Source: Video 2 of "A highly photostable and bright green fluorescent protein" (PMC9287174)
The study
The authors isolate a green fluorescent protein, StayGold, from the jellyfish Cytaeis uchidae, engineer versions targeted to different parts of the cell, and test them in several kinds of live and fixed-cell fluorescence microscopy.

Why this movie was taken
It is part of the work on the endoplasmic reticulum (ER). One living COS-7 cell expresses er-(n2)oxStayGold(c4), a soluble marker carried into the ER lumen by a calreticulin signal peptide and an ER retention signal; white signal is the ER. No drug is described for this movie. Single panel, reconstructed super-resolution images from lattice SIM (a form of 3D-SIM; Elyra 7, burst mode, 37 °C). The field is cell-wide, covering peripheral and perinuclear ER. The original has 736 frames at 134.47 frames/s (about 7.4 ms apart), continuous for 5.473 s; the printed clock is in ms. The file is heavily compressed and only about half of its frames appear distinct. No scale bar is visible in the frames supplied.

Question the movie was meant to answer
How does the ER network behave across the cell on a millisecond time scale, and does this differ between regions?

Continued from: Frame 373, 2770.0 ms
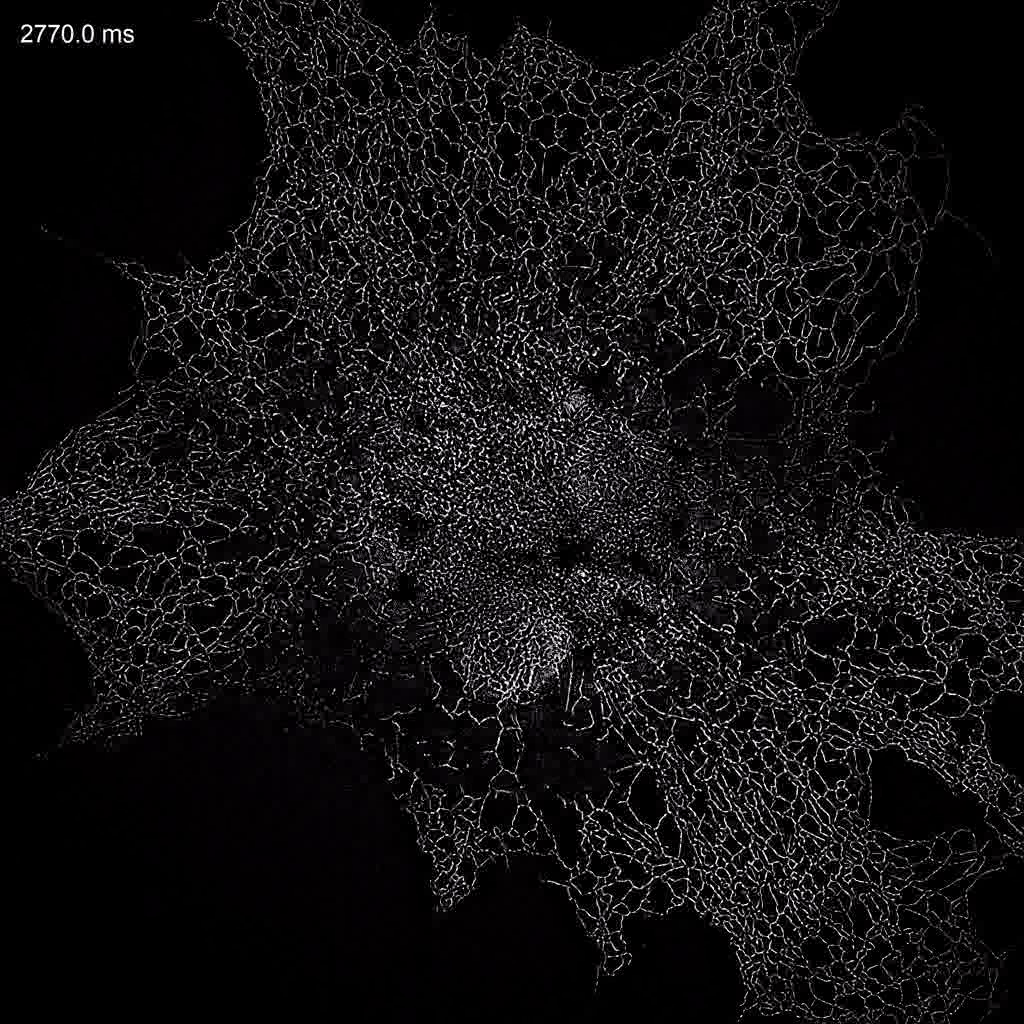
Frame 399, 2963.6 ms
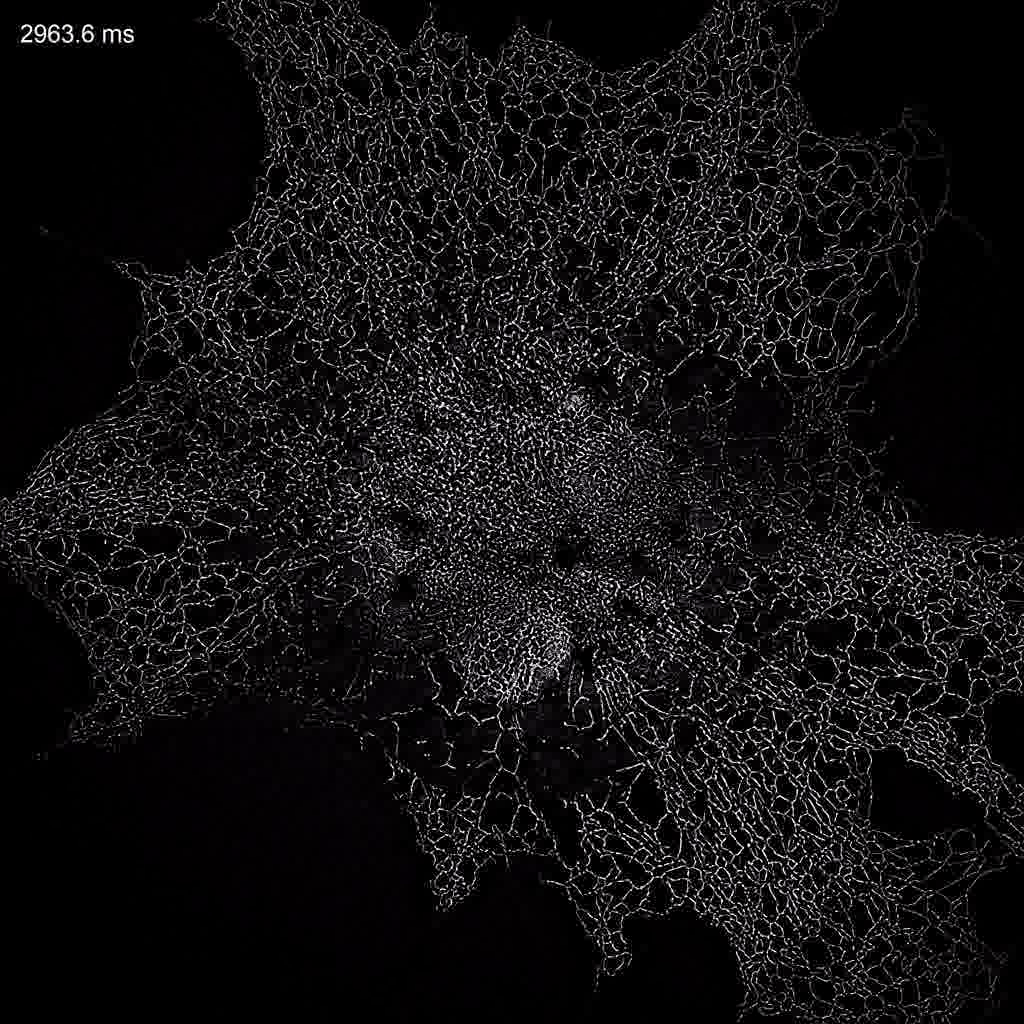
The ER starts a new tubule at the right margin. From the arched tubules just above the right lobe, a thin process first appears at about 2.8 s and is clearly longer by 2964 ms, pointing outward beyond the former edge of the ER. Its growth from an existing tubule suggests pulling along a microtubule or in a narrow cell protrusion, though no microtubule or plasma-membrane marker shows this. The peripheral ER therefore is not merely holding its shape, even though most polygons and the parallel tubules of the lower right lobe persist.

Beside the lower dome, the straight tubule begins to shift toward the branched tubule on its right, and their lower ends now lie close, so the strands look hooked. They may be about to meet, but nearness in projection does not establish a junction. In the perinuclear ER, the segments stay largely recognisable between views 30 to 45 ms apart, and the longer the interval the more they differ, so the pattern evolves over the 0.19 s rather than being reshuffled from image to image.

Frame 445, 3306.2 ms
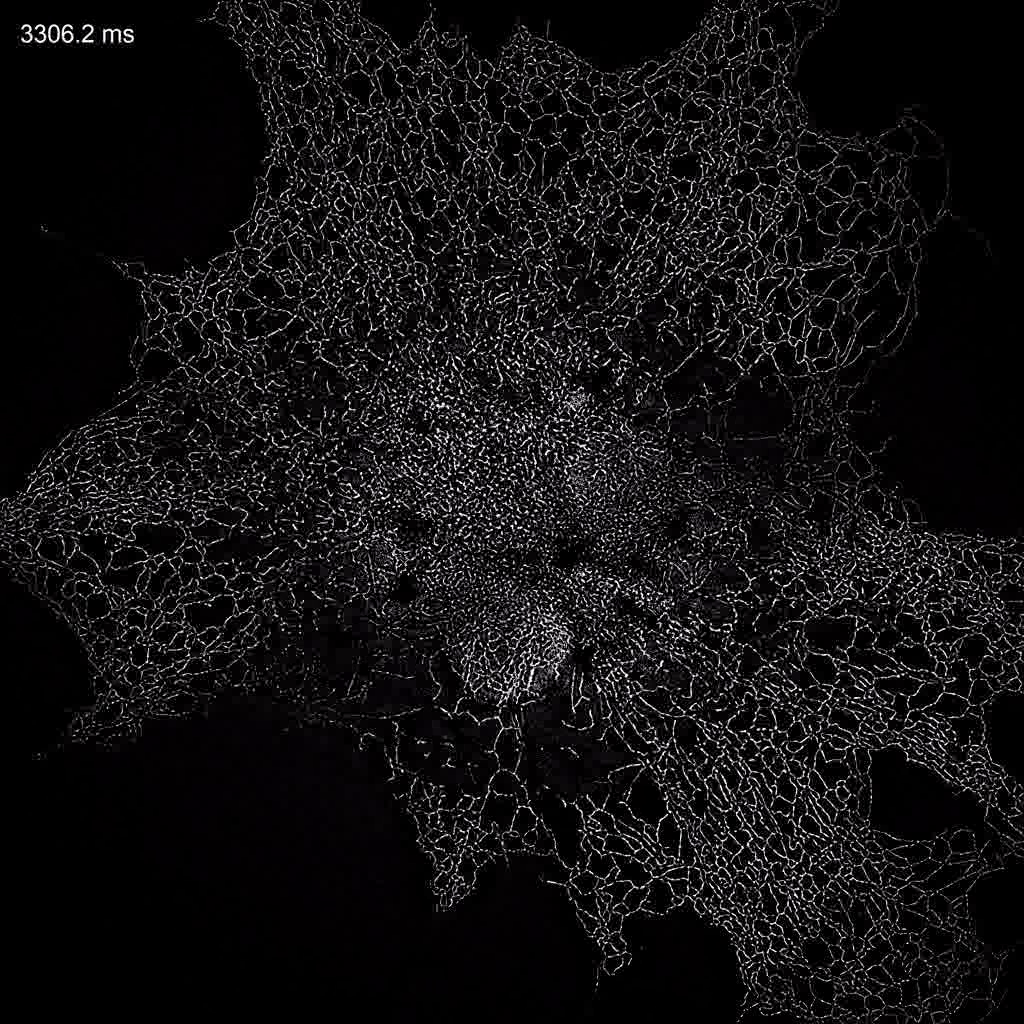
The ER extends its new right-margin tubule steadily outward through 3.31 s. The tip advances between views rather than flashing on and off, so this is growth and not a brief change in detection. Beside the lower dome, the straight tubule moves sideways toward the branched tubule on its right. By about 3.28 s its lower end touches one arm of that tubule, enclosing a small triangle in the image. This could be a new contact on the way to a junction, or two tubules at slightly different depths. Most other peripheral polygons and the parallel tubules of the lower right lobe persist.

In the perinuclear ER, the lower dome and the central gap hold position, and the gap shows no clear change in size beyond its usual fluctuation. The ER around it therefore gives no sign of closing in, and the organelle probably occupying it stays.

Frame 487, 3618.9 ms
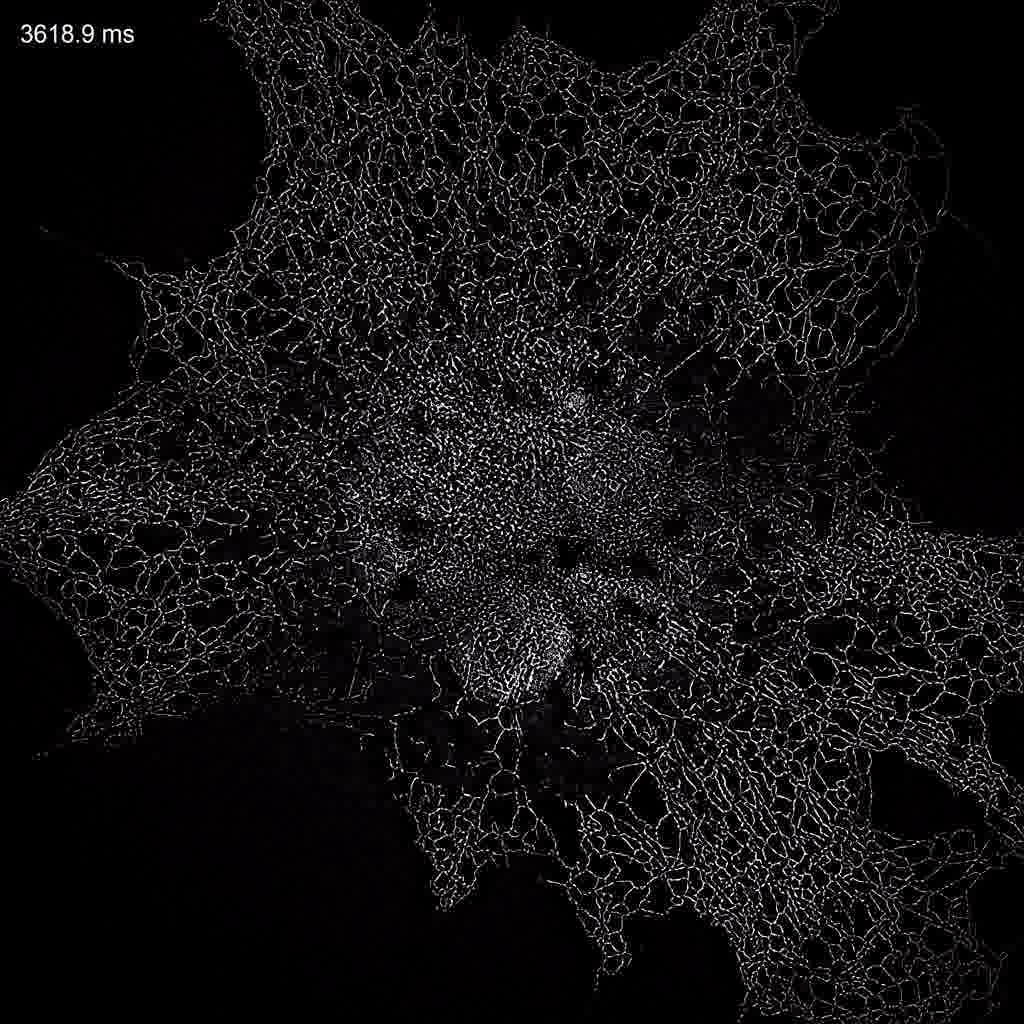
The ER now extends tubules at two separate sites. The right-margin tubule keeps lengthening outward, and in the left lobe a second tubule sprouts from a junction near 3.3 s and grows straight across an open polygon through 3.62 s. Both grow at their tips while the surrounding tubules mostly keep their places, which fits local pulling by motors or growing microtubules better than movement of a whole lobe. In the upper lobe, the space left by the lost junction is now a single wide polygon. The diagonal tubule at the upper right edge of the perinuclear mass is continuous, though it has shifted sideways slightly during the interval.

Beside the lower dome, the straight tubule stays in contact with the branched tubule, so that meeting has lasted longer than a flicker. In the perinuclear ER, the central gap and dome hold position while segments change gradually around them.

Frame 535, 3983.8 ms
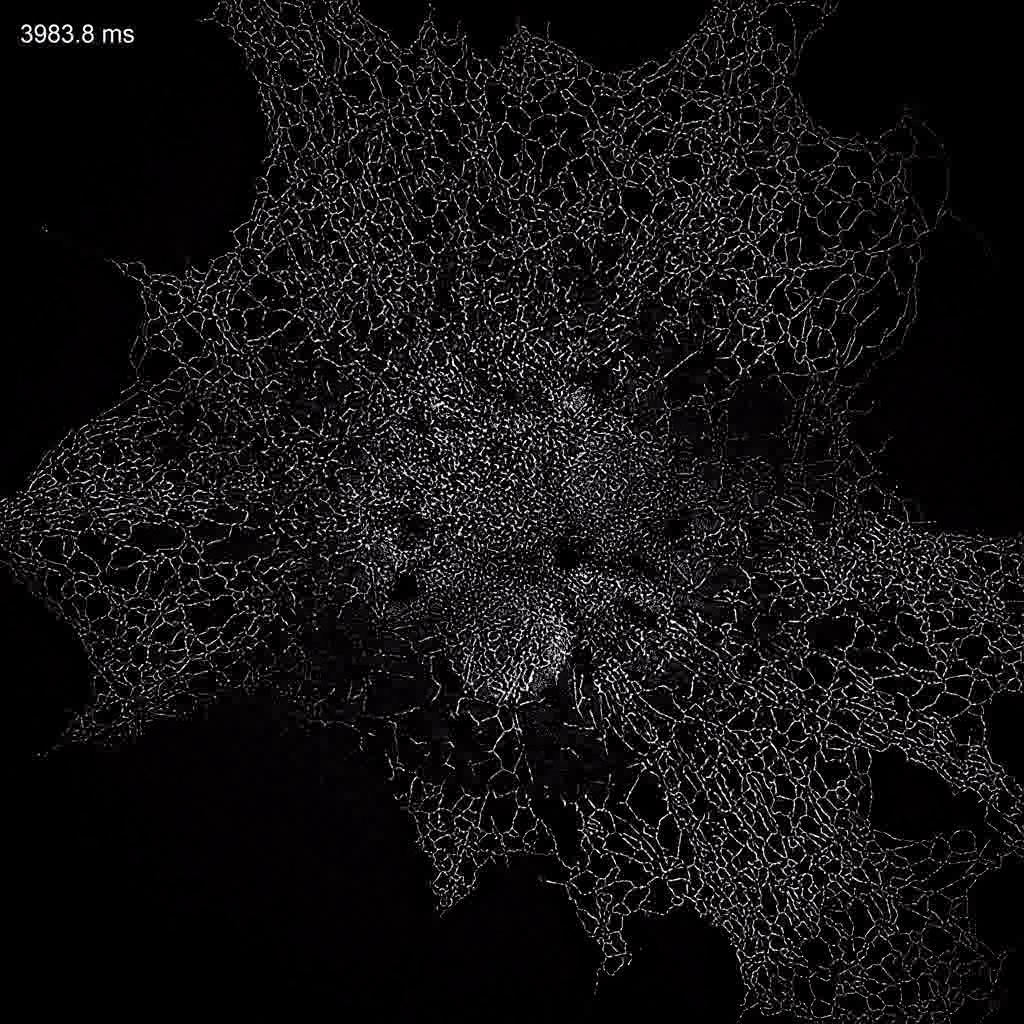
The ER brings one tubule to full length while another still grows and a third retracts. The right-margin tubule stops advancing at about 3.9 s, after covering about the width of a large peripheral polygon in 1.1 to 1.2 s. The left-lobe tubule continues straight across its polygon. At the left-margin notch, the short strand that ends freely begins to withdraw near 3.7 s, so extension and retraction balance across the cell. Near the lower right lobe, the ends of a fan of parallel tubules slide toward the base of the open polygon. The marker's signal has not fallen after more than 500 frames, so bleaching is not hiding these changes.

In the perinuclear ER, the dome and the central gap stay in place, and the smaller gap to its right varies no more than it did before. The straight tubule beside the dome keeps moving toward its neighbour.

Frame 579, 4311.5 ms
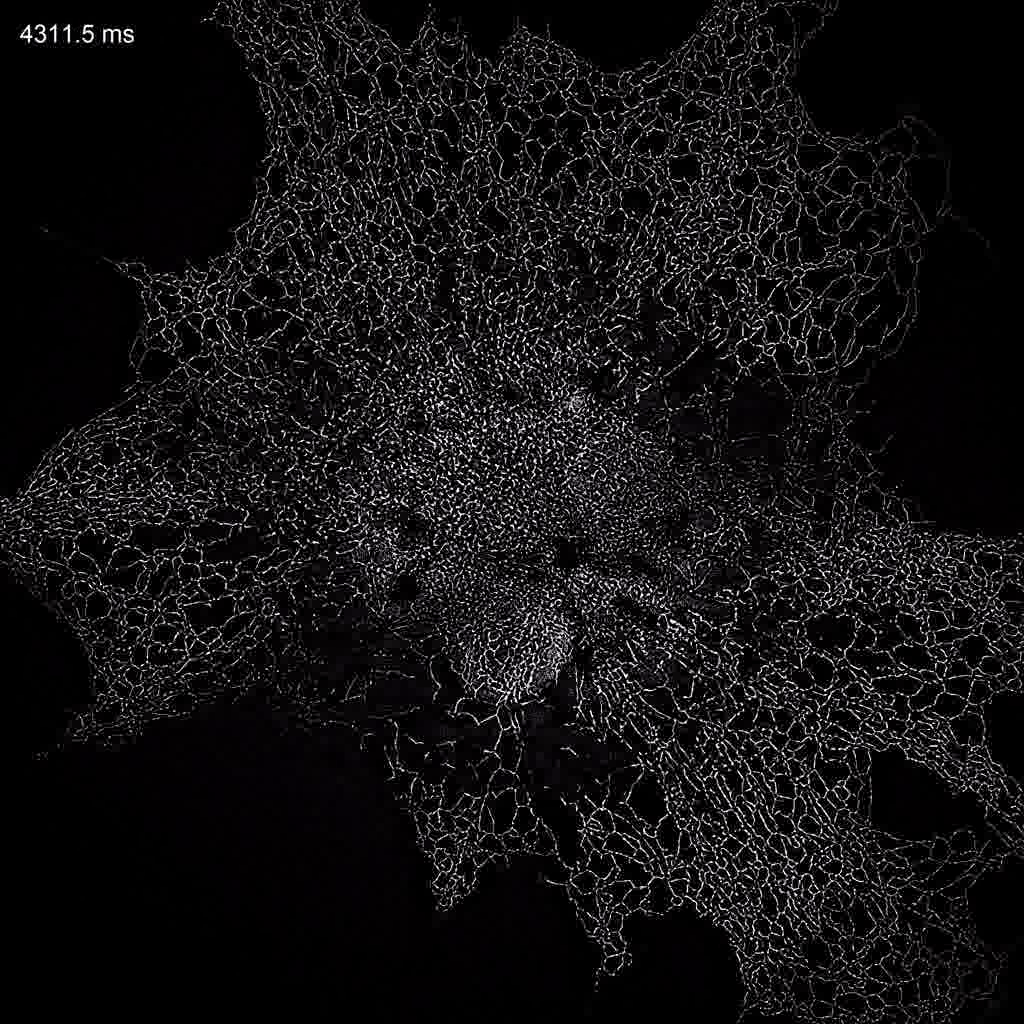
The ER's left-lobe tubule has reached the network on the far side of its polygon by 4.31 s. It crossed about a polygon's width in under a second, consistent with the growth of about 1 µm/s reported for ER tubules (PMC11494354), although the absolute speed cannot be set without a scale. A growing tubule that meets another normally fuses to it through atlastin in other work; whether this one has fused is not yet clear. The right-margin tubule keeps its length. The short strand at the left-margin notch keeps withdrawing toward its base, while the tubule below it still spans the notch.

Beside the lower dome, the straight tubule reaches the fork of the branched tubule and overlaps it, so sideways movement has changed the layout there. The perinuclear ER keeps its central gap and lower dome, and its fine pattern still changes gradually around them.

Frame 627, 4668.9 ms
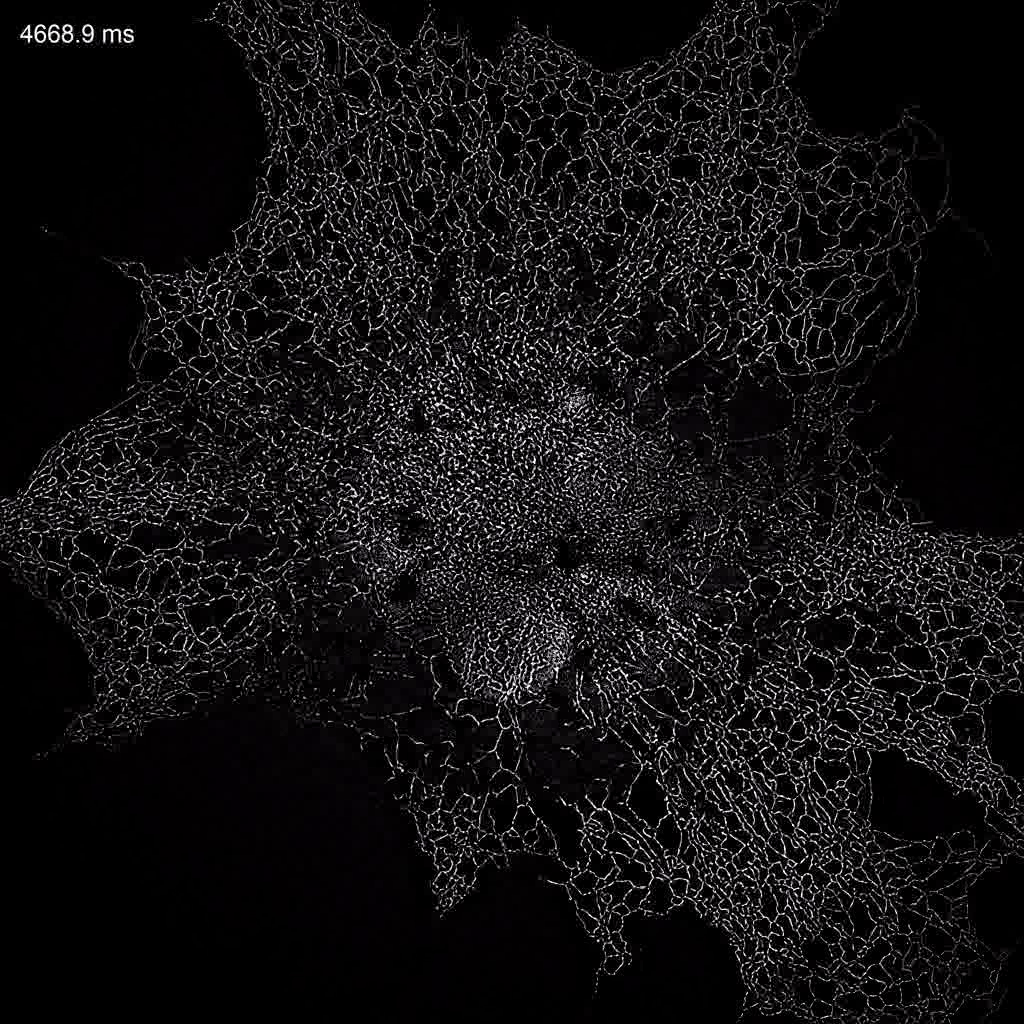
The ER gains a lasting connection in the left lobe. By about 4.6 s the tubule that grew across the polygon is continuous with the network at both ends and encloses a new narrow space, as a new tubule does after fusion. Projection cannot prove membrane fusion, but the growth toward this site and the continuous signal make it likely. Near the lower right lobe, a small ring lies at the upper left edge of the open polygon, and the fan of parallel tubules extends further past the polygon's base. The short strand at the left-margin notch goes on withdrawing.

Beside the lower dome, the straight tubule runs past the fork it met and its lower end reaches the curved tubule below, a second probable contact. The perinuclear ER shows no comparable event that I can resolve, because single tubules are hard to follow there; its dome and central gap hold position.

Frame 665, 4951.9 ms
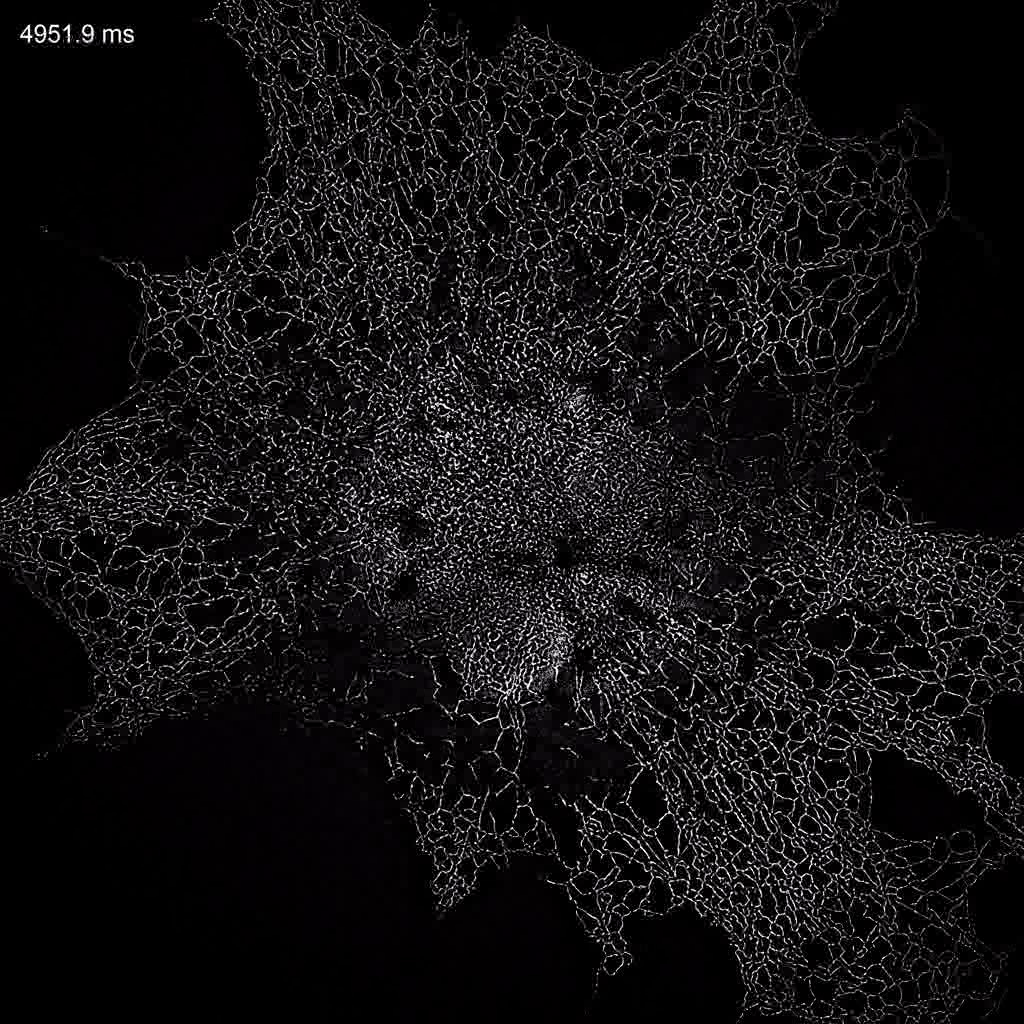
The ER keeps the tubules it has just made. The left-lobe tubule remains continuous with the network at both ends through 4.95 s, and the right-margin tubule keeps nearly its full length, so both are lasting additions on this time scale. The short strand at the left-margin notch continues to shrink back. Beside the lower dome, the straight tubule and the branched tubule lie almost side by side, drawing closer along their upper parts, as tubules do when a junction between them slides like a zip, though two separate tubules crowding together would look the same. The diagonal tubule at the upper right edge of the perinuclear mass stays largely continuous.

The central gap remains open but looks narrower than it was early in the movie. Nearby ER may have moved toward it or its occupant may have shifted in depth; more out-of-focus signal could do the same. The lower dome keeps its place.

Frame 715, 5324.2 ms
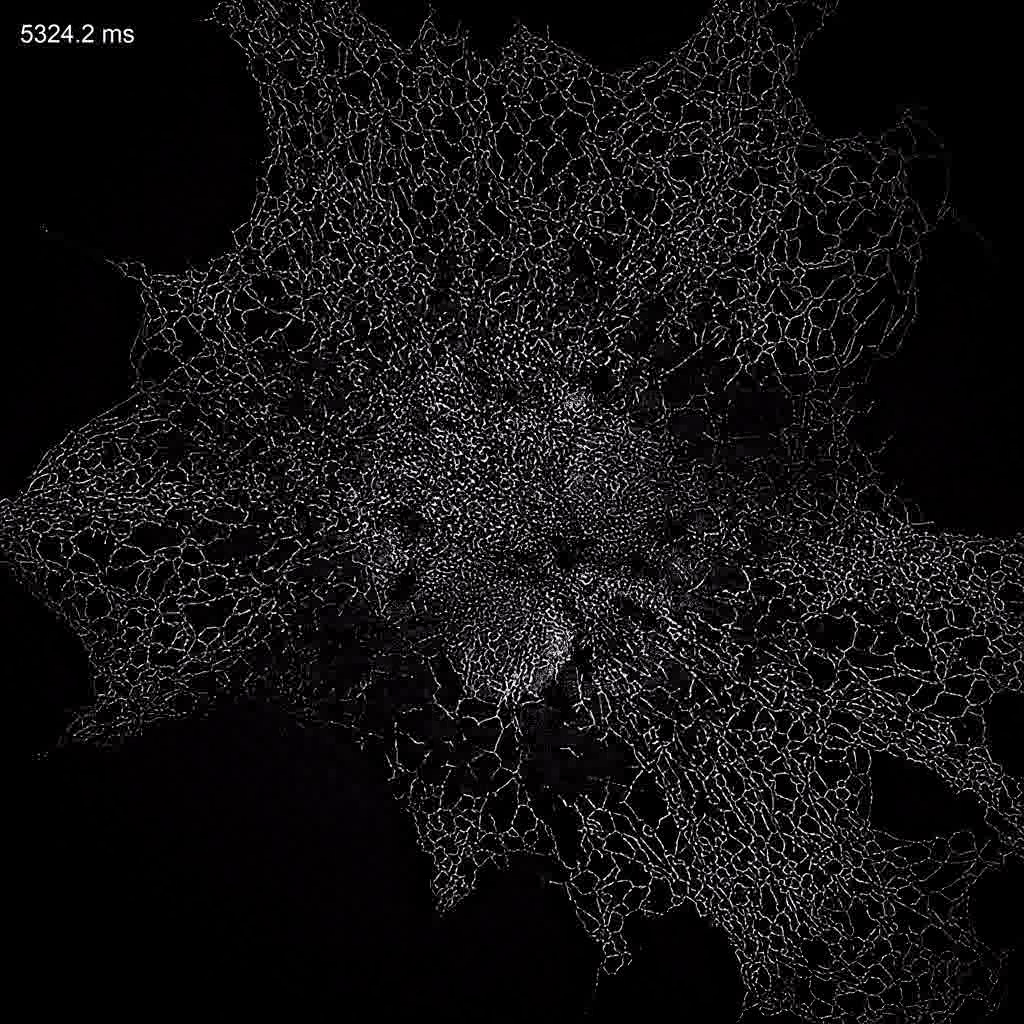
The ER draws two tubules together beside the lower dome. Near 5.1 s the upper parts of the straight and branched tubules become one line in the image, about two seconds after the straight one began to move. Zipping by a sliding junction would explain this, but two tubules pressed together or overlapping in depth cannot be excluded. The short strand at the left-margin notch has withdrawn to a stub, while the left-lobe and right-margin tubules persist. Near the lower right lobe, the ends of the fan of parallel tubules have moved beyond the old base of the polygon. Many peripheral connections still outlast five seconds, so these are local rearrangements in a network that is mostly retained.

In the perinuclear ER, the lower dome keeps more of its original pattern than any peripheral lobe I compared. The central gap is narrower still. Rapid central motion is therefore not supported by this recording.

